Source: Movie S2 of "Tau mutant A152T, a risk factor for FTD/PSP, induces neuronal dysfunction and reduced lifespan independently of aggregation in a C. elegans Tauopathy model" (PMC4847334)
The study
The authors make transgenic C. elegans that express full-length human tau (2N4R), either wild-type or with the A152T mutation, in all neurons from the snb-1 promoter. For each form they keep one line with lower (-lo) and one with higher (-hi) tau levels, and test what tau does to movement, neurons and lifespan.

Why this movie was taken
It is an example of the thrash assay for one line, day-1 old adults of the wild-type tau, higher-expression line (Tau wt-hi). Worms are placed in 20 µl of M9 buffer on a glass slide, left to settle for 1 min, and their body bends are counted for 30 s. Single panel, whole worms seen as dark shapes on a bright background; no fluorescence is shown. The worms also carry a Pmyo-2::gfp marker, not visible here. There is no clock or scale bar; the frame interval and magnification are not stated, and many frames are repeats.

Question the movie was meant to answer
How do adult worms of this line move in liquid, and how often do they bend their bodies?

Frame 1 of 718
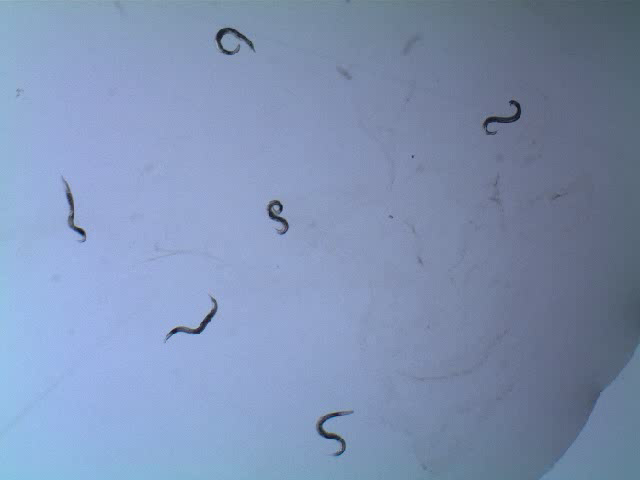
Six day-1 adult worms lie in a drop of M9, each with a motor circuit whose neurons all carry human wild-type tau at the higher level. In C. elegans, cholinergic motor neurons along the ventral nerve cord contract body-wall muscle on one side while driving GABAergic neurons that relax the opposite side. Head and cord oscillators, tuned by stretch feedback, make these contractions alternate dorsally and ventrally and travel along the body. In liquid, healthy young adults usually swim with shallow, C-shaped bends; counting each switch of side separately, a wild-type worm can exceed four thrashes per second (PMC2729753). Counting bends therefore tests the whole chain from neuron to synapse to muscle. Tau binds axonal microtubules, and excess could disturb transport or transmission; the muscles do not express the transgene.

At this instant the bodies are strongly but unevenly flexed. One worm is hooked into an almost closed loop, another is S-shaped with one end curled tightly, and others hold two opposing bends or a shallow, kinked wave. The muscles can therefore shorten hard on either side, but several postures are more curled than a typical swimming C, which might reflect poorly balanced dorsal and ventral drive. A single frame cannot separate a fixed coil from a passing phase of a stroke; whether these bends alternate will decide.

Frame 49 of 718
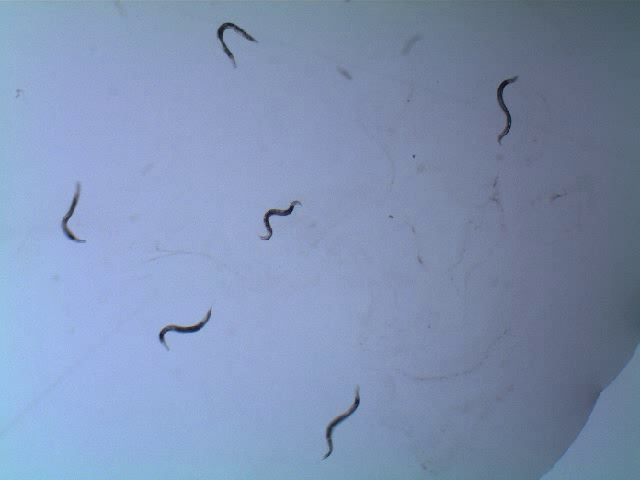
The motor circuits of all six worms are still producing bends, but with very different rhythm and completeness. The two lowest worms alternate best. One passes from an arch through a nearly straight body into a double bend and back to an arch, and the bottom worm swings from a C through an opposite, shallower curve and back to a C. Dorsal and ventral muscle are therefore taking turns, so excitation still reaches both sides in sequence. This does not show that cross-inhibition is intact: worms lacking GABA transmission still undulate, but more slowly (PMC7986531).

The tight curls were not fixed. The central worm unrolls one end and bends it the other way, yet its middle stays flexed, while the right-hand worm closes into a hook and then opens into an S. The uppermost worm keeps its midbody bend on the same side and mainly opens and closes one end. Local muscle drive persists there, but the full-body alternation is weak, perhaps because tau disturbs transmission or wave coordination. Without an untransformed control or a clock, neither cause nor rate can be settled.

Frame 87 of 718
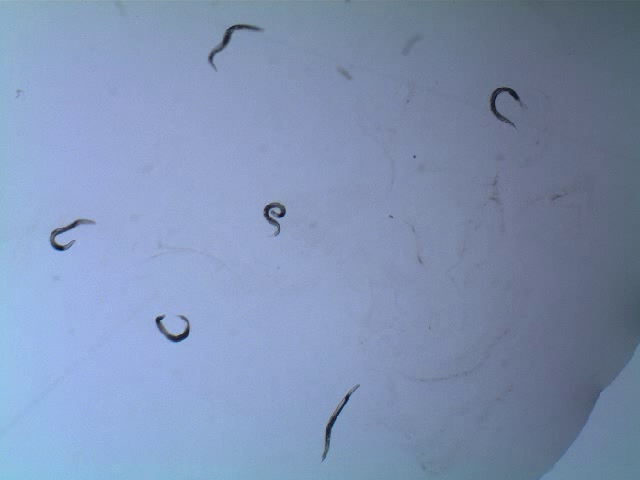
The two lowest worms still switch muscle activity cleanly between the two sides. The bottom worm reverses from a bend on one side to a deep C on the other within about six frames, hooks back to the first side, and only then straightens. It stays almost straight to the end of the interval while its neighbour keeps moving, so this is a real pause in its drive. The neighbour turns from an arch into the opposite U, then tightens into an almost closed ring, deeper than a typical swimming C.

The central worm instead spends the whole interval winding one end into a tight coil while its other half stays bent the opposite way. Its muscles can shorten fully, so its slowness probably lies in motor drive: excitation may persist on one side because the switch between sides is weak. The right-hand worm holds an S for most of the interval, then closes into a hook, and the left worm deepens and relaxes a bend on one side only.

The uppermost worm now forms an opposing bend in its lower half, so its alternation is slow rather than absent.

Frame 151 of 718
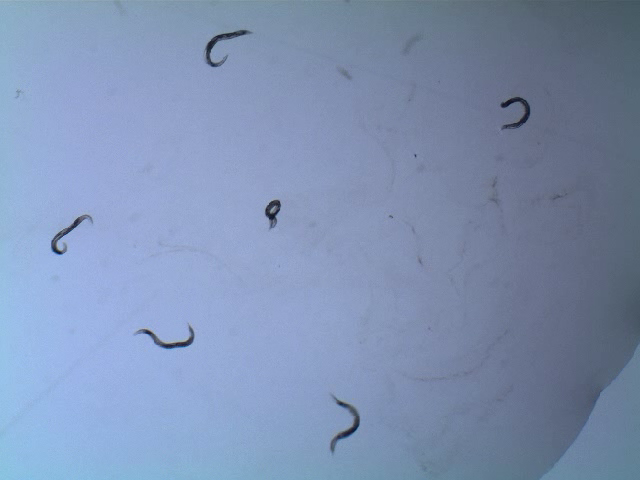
The bend-generating circuit now shows its order of action. In the worm above the bottom one, a new bend starts at one end, probably the head, while the old bend persists at the other. The opposite bend then takes over the body, carrying it from U through S to arch and back to U. Wave propagation along its cord therefore works. The bottom worm was pausing: it stays straight, flexes one end twice, then recruits a full-body C, so end flexing can occur before the rest of the body joins in.

The right-hand worm reverses its C only once, through a lingering S. The uppermost worm swings its lower end back and forth while keeping its upper bend, suggesting weak coupling between body regions. The central worm holds its coil for most of the interval, then the opposing bend disappears and the body closes into a loop with its ends crossed, consistent with prolonged one-sided excitation. The left worm slowly tightens its hook but also bends its other end the opposite way, so my "one side only" was too strong.

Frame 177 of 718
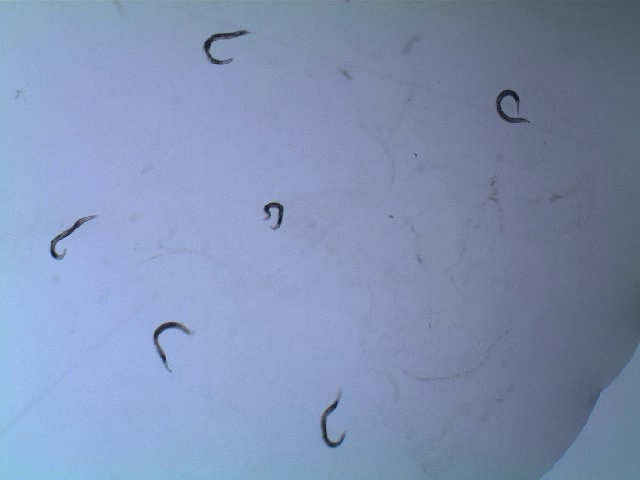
Three of the six motor circuits now switch sides, while the other three drive mainly one side. The bottom worm passes through a nearly straight, slightly sinuous posture into the opposite C, and one end starts to unbend while the other stays curled. Its neighbour again starts the new bend at one end, which displaces the old U and becomes a full arch. The right-hand worm also reverses, through an S to a nearly closed loop, so its oscillator can make full strokes but bends very deeply.

The left worm relaxes its hook almost to straight, then re-forms it on the same side: drive shuts off, yet the opposite muscles do not take over. The central worm opens its loop into a hairpin, moving its ends around a persistent midbody bend, and the uppermost worm merely adjusts its hook. Weak handover between sides would explain this, though tau's part is unproven.

All six worms leap to new postures in the same step at the start of the interval, so some time is probably missing there and those first releases may look faster than they were. Repeated frames last only a few frames at a time, so the longer pauses and held bends noted earlier are real.

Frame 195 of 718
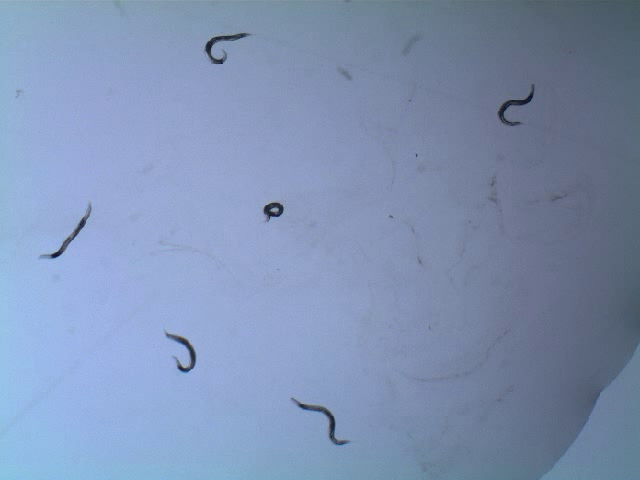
Four of the six motor circuits now hand activity to the opposite muscles, each starting locally. The worm above the bottom one forms a new bend at its lower end while the old arch lingers at the other; the new bend then takes over as a deep hook. The bottom worm bends its upper end the opposite way and this bend spreads toward midbody, but its old curl persists, so the reversal is incomplete. The right-hand worm tightens its loop before one end opens and swings into an S.

The left worm releases its hook, then curves shallowly the other way, correcting my note that its opposite muscles do not take over; that side may simply be recruited late or weakly.

The central worm does the reverse, closing its hairpin into a small ring, while the uppermost tightens its hook. Their muscles contract strongly without switching side, consistent with persistent one-sided excitation or weak cross-inhibition. Whether tau causes this cannot be told without controls.

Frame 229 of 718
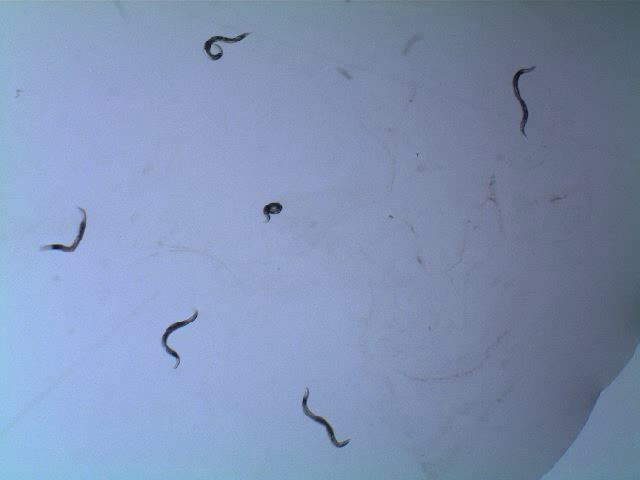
The motor circuits still separate into two behaviours. In three worms, one end reverses before the rest of the body follows. The worm above the bottom one keeps its hook, then bends its upper end the opposite way while the old curl lingers below; the new bend takes over midbody. I placed its previous new bend at the lower end, so either the wave direction changed or my head assignment is unreliable. The right-hand worm's upper end curls one way, then back the other, with its body unfolding through a shallow S. The bottom worm replaces its upper bend with the opposite one but keeps its lower curl, so this reversal is again incomplete.

The left worm flexes its lower end one way, then bends sharply near that end as the tip swings back, without a full-body stroke. The central ring and uppermost hook persist, with only small adjustments, which continues to fit prolonged one-sided drive or failed handover. Both behaviours occur within one tau line, so impairment is variable, if tau is responsible.

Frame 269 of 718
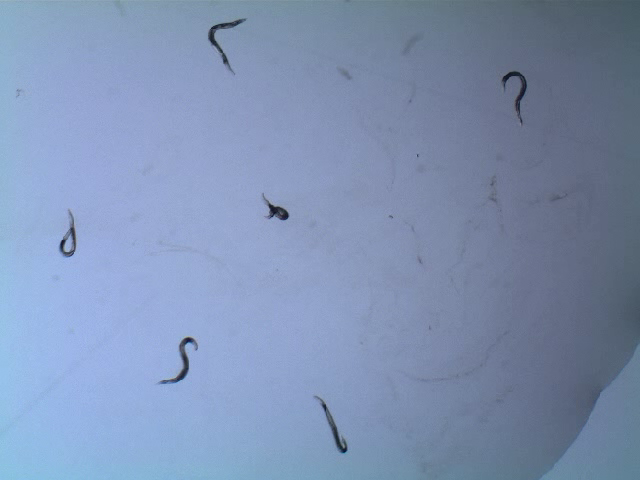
Drive to the bent side is now easing in the uppermost worm: its hook opens steadily into a wide V while the midbody bend stays on the same side. Its muscles can relax, so the hook was not a fixed contracture, but the opposite muscles have not visibly taken over.

The worm above the bottom one still makes the fullest stroke. One end swings over, the bend spreads until the body closes into a ring, and then apparently the same end turns outward and forms an S. If so, one end led both reversals and is probably the head, with the ring reflecting a bend that lasts into the next stroke. The right-hand worm's upper end also reverses and deepens into a hook.

The left worm folds from an L into a U and then a crossed loop, all on one side. The bottom worm loses its upper bend but tightens its lower curl, so the regions are poorly coordinated. The central worm frees one end while its ring persists, suggesting local activity despite sustained midbody drive. Tau's role remains unproven.

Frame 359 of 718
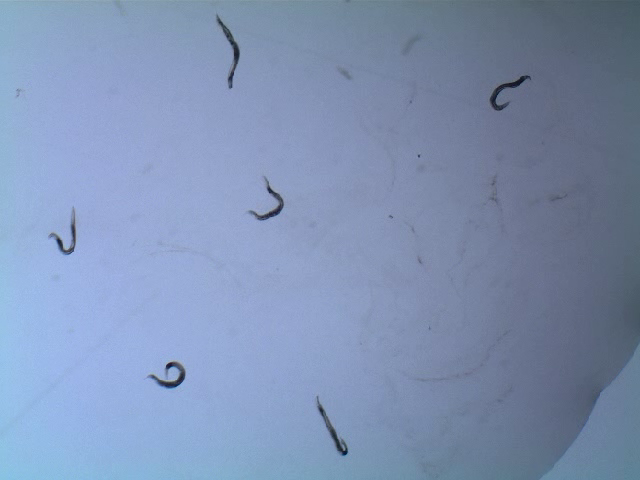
Control of the body bend has now crossed sides in the uppermost worm. Its old bend persists while the lower end starts the opposite one, weakens as the original C briefly returns, then the new bend spreads through the body and leaves a shallow opposite arc. I had seen no takeover by its opposite muscles; they can take over, but late and after a failed attempt, which suggests slow or unreliable handover rather than lost drive.

The central worm's coil also releases, but its midbody stays bent on the same side as it opens, closes into a ring and opens again. Excitation there rises and falls without switching sides, so a fixed contracture is unlikely. The left worm repeatedly flexes one end around a lasting bend, and the bottom worm's lower curl eases and re-forms.

The worm above the bottom one winds one end, then the other, into deep opposite curls, while the right-hand worm reverses, holds a deep C, then unfolds into an S. Brief strokes could be missed here, and tau's role remains unproven.

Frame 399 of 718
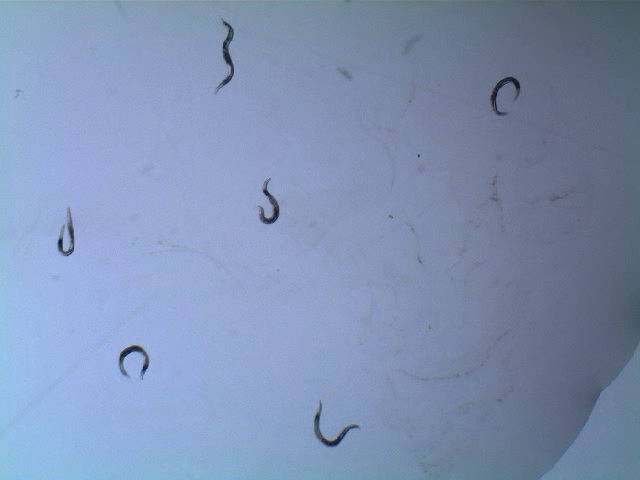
Only one motor circuit hands activity fully across the body this time. The worm above the bottom one releases its curl, passes through a shallow S and a nearly straight posture, then draws the opposite muscles into a deep, almost closed C. All worms barely change just before that final stroke, probably from repeated frames, so that straight posture need not be a pause.

The right-hand worm unfolds its lower C while its upper end starts another bend on the same side. The opposite bend between them stays shallow, so the body re-forms a deep C without a full alternation. The uppermost worm replaces its arc with several shallow bends at once, a shorter wave than the usual single swimming C, perhaps because its body regions fall out of phase.

The central worm's long-lasting midbody bend shifts into its lower half as the upper half bends the opposite way, so it is less locked than I suggested. The left worm folds into a hairpin, and the bottom worm's curl widens into a U, neither switching sides. Tau's role remains unproven.

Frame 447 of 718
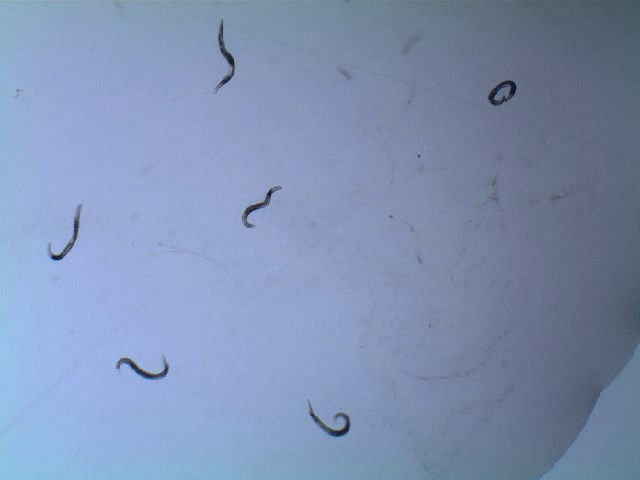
The motor circuits move between alternating and one-sided activity, so my division of these worms into two behaviours (frame 229) was too fixed. The central worm, long biased to one side, first tightens its lower curl into a loop, then frees that end and bends its lower half the opposite way. The right-hand worm, which made full strokes earlier, now winds into a ring and stays there, consistent with prolonged excitation on one side.

The bottom worm at last releases its long-lasting bend: a shallow opposite bend replaces it from the lower end, then that end curls deeply back to the original side. The worm above it swings one end out and flattens, re-forms its arch, and only later recruits the opposite muscles in half its body, another late handover after a failed attempt. The uppermost worm's bends merge into one shallow arc, which reverses in its lower half first. The left worm only opens and closes its hairpin. An intermittently failing side switch could explain this; tau's part remains unproven.

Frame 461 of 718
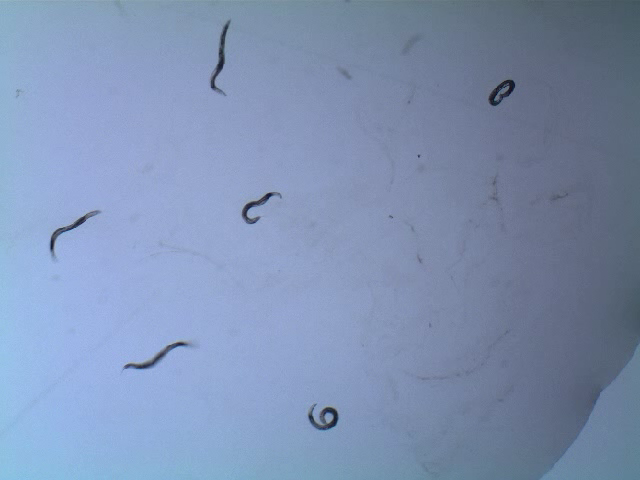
In three worms, the motor circuits now recruit the opposite muscles at one end while the rest of the body lags. The worm above the bottom one swings one end outward and begins the reverse bend there, as its old U flattens and moves toward the other end, where the earlier arch shrinks. That sequence fits a wave travelling away from the leading end, probably the head. The left worm opens its hairpin, straightens quickly, then bends its lower half the other way, so its recent one-sidedness was again not a lost ability to switch. The uppermost worm replaces its lower bend with an opposite hook, while its upper body stays nearly straight.

The bottom worm instead winds into a tight spiral, and the right-hand ring barely changes, consistent with drive persisting on one side. The central worm deepens two opposing bends without exchanging them, so both sides are active but in different regions. Failed handover or poor coupling could explain this; tau's contribution remains unproven.

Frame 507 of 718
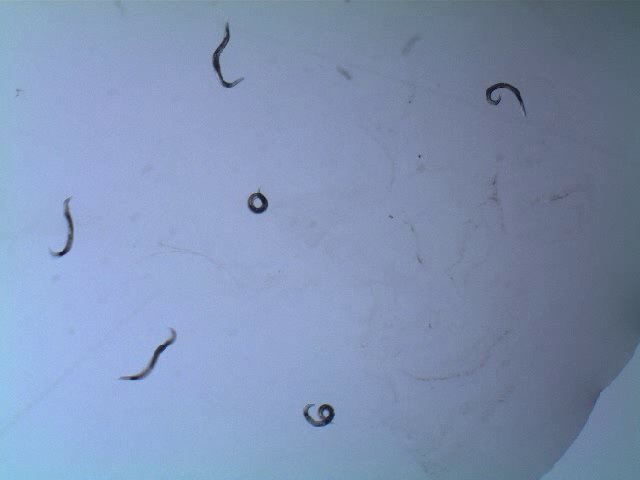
The side-to-side switch now completes clearly in two motor circuits. The worm above the bottom one turns its lagging S into a full arch and then an almost closed ring, so the bend begun at its leading end has taken over the body. Apparently that same end then turns outward into the opposite bend, strengthening its assignment as the head. This reversal fails to spread, however, and the body flattens. The left worm holds a hook at its lower end, then releases it and quickly bows most of its body the other way, so it can make a full stroke after a long delay.

The uppermost worm's lower end curls one way and back, finally drawing in midbody. The right-hand worm opens its ring but keeps one end coiled. The central worm loses its opposing bend and closes into a ring, while the bottom worm's spiral barely changes. Deep coiling with late release still suggests persistent one-sided excitation. In other worms coiling is often linked to abnormal cholinergic signalling (PMC10163325), while loss of GABA transmission slows and disorganises swimming (PMC7986531), so either fault could contribute; tau's role remains unproven.

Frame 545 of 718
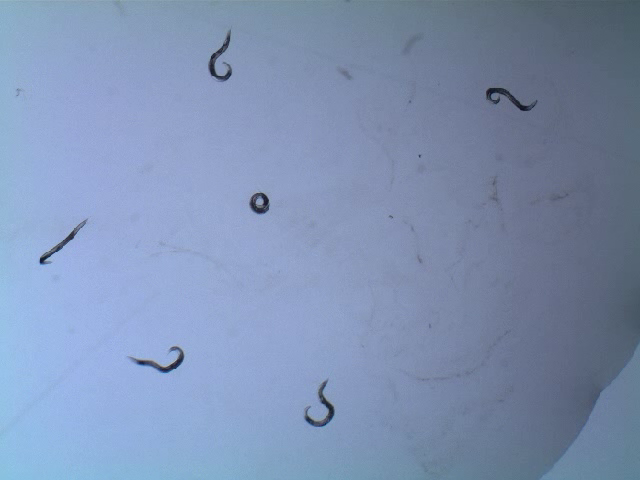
The motor circuits keep starting reversals locally, and only one carries the bend along most of the body. The worm above the bottom one draws its leading end into a C that becomes almost a ring, then turns that same end outward while the old bend shifts toward the trailing end. This order repeats, so a head-to-tail wave remains the best reading.

The left worm straightens and quickly flexes its lower end the opposite way, but that bend then folds tightly on itself while the rest of the body stays straight. Drive at this end is strong, so the failure probably lies in passing it along the cord. The bottom worm's spiral, long unchanged, unwinds step by step over about 20 frames and its freed end begins a shallow opposite bend, so the coil was again a held state of the circuit, not fixed muscle.

The right-hand worm also bends its free end the other way while its coil persists. The uppermost hook slowly deepens, and the central ring barely changes, consistent with prolonged one-sided excitation; tau's role remains unproven.

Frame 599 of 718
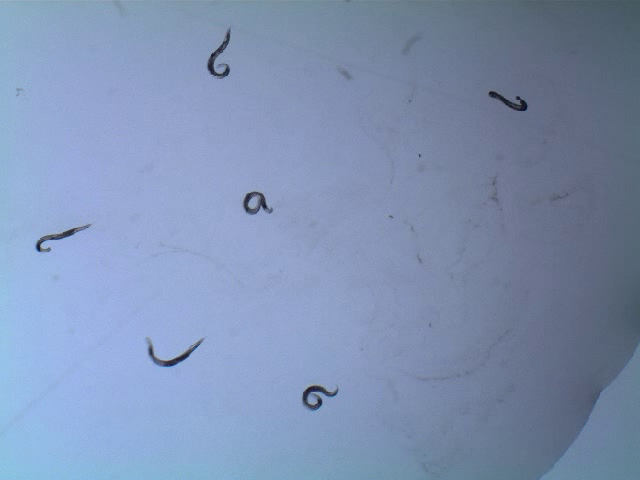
Two motor circuits now pass alternating drive along the whole body. The worm above the bottom one makes its cleanest cycle so far: its left end starts an arch while the old U moves toward the other end, then starts the next U as that arch is displaced in turn. The bends stay fairly shallow, as in normal swimming, and their order supports that end being the head. The bottom worm also completes a reversal. The bend at its upper end moves into the lower body, which then winds into a spiral on the opposite side as the upper end begins to bend back.

The left worm's lower end unfolds, flexes the other way and hooks back, while its upper body stays nearly straight. That supports failed propagation rather than a lost local rhythm.

The right-hand worm deepens one end into a hook and appears to keep the other folded. The central ring frees one end only late, and the uppermost hook tightens slightly, consistent with prolonged one-sided excitation. Tau's role remains unproven.

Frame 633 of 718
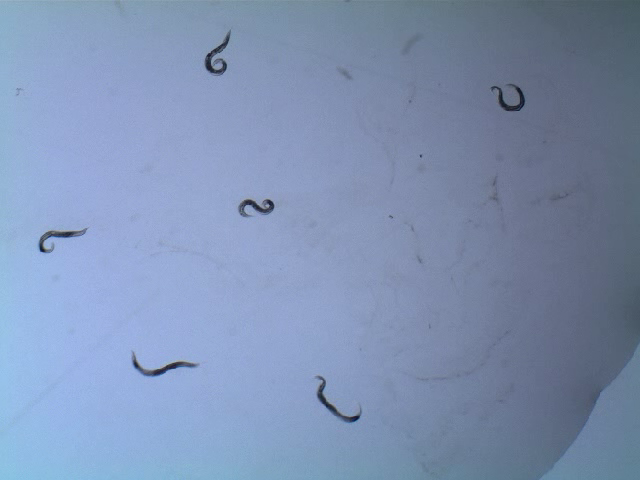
The motor circuits still differ most in how completely they pass a bend along the body. The worm above the bottom one starts an arch at its left, presumptive head end, but that arch vanishes and the body flattens into a shallow opposite bend. The arch re-forms and moves rearward as the next U begins at the leading end, so the wave works, though its first attempt fails to spread.

The bottom worm winds its spiral into a closed ring; the coiled end then swings out, the ring opens and the freed end curls again, apparently on the same side as the spiral. Drive to one side thus builds up, collapses and returns without a clear turn for the opposite muscles.

The central ring opens and its right end coils tightly the other way, but the opposite curl remains: both sides contract in different regions, without handover. The right-hand worm opens its fold into a deep C. The uppermost and left hooks tighten slightly without switching, so a thrash count would score these two near zero here. Tau's role remains unproven.

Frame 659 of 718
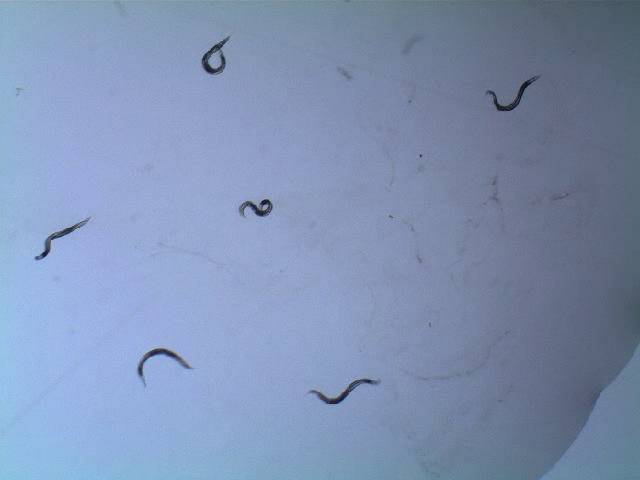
The motor circuit of the worm above the bottom one again passes a bend along its whole body. The U spreads from the left, presumptive head end, the opposite arch starts there, and the old U shrinks toward the other end until the arch takes over.

In the bottom worm, one-sided drive winds the lower end into a ring and then collapses: the ring springs open to a U, and the freed end at once bends the other way. The opposite muscles can therefore be recruited quickly once the coil releases, so the delay probably lies in ending the previous contraction. Here the lower end leads, unlike the earlier sequence from the upper end (frame 599), so its wave direction is uncertain or variable.

The left worm's hook opens quickly into a shallow opposite bend, but its upper body stays straight. The right-hand worm swings its upper end outward while its midbody bend persists. The uppermost worm's curl widens and the central worm's right coil tightens, neither switching sides. Tau's role remains unproven.

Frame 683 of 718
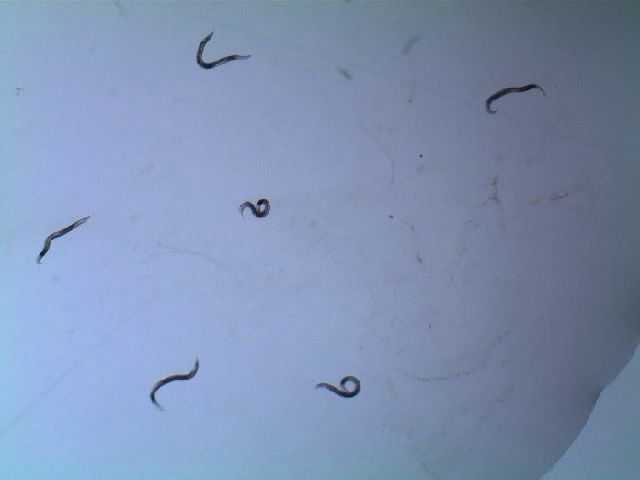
The motor circuits of three worms now hand activity fully to the opposite muscles. The worm above the bottom one gives another clean cycle: its left, presumptive head end turns outward out of the arch, the new U travels toward the other end, and the next arch is already forming at the leading end. In the bottom worm, successive bends move from the right end leftward, making that end the probable head here, but the last bend winds up into a closed ring. Its wave therefore propagates, yet contraction at the leading end overshoots, probably because one-sided drive is ended late.

The right-hand worm, whose midbody bend had persisted, forms a bend at its upper end, holds an S, then loses the old U to a shallow opposite arc, another late but complete switch.

The uppermost worm opens from a loop to a V without switching side, the left worm only straightens its lower hook slightly, and the central worm stays coiled. Such uneven output would lower the group's bend count, though attributing it to tau needs controls.

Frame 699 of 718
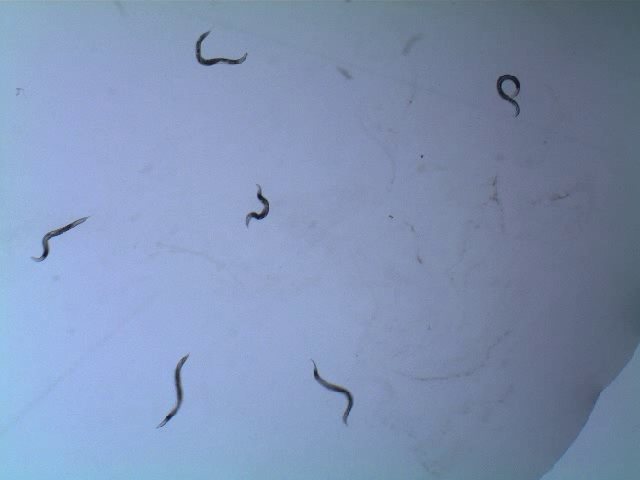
The bottom worm's motor circuit again holds one-sided drive, then lets it collapse. Its ring persists for most of the interval, opens to a U and ends as a shallow S, so its muscles do relax once drive ends. The central worm's coil loosens too: its freed end swings upward, but the midbody bend stays on the same side. Most of the worms jump together at the last step of the interval, which also contains both of these releases, so some time may be missing and their speed cannot be trusted.

The worm above the bottom one keeps its wave going. Its arch takes over the body, then the lower, presumptive head end swings outward into a shallow opposite bend as the old bend moves toward the other end. The right-hand worm deepens its arc into a ring before its lower end turns outward; since its upper end led before, its head end is uncertain.

The left worm's lower end flexes one way and then the other with its upper body straight, supporting failed propagation. The uppermost worm's bend only changes shape, without switching side. Tau's role remains unproven.

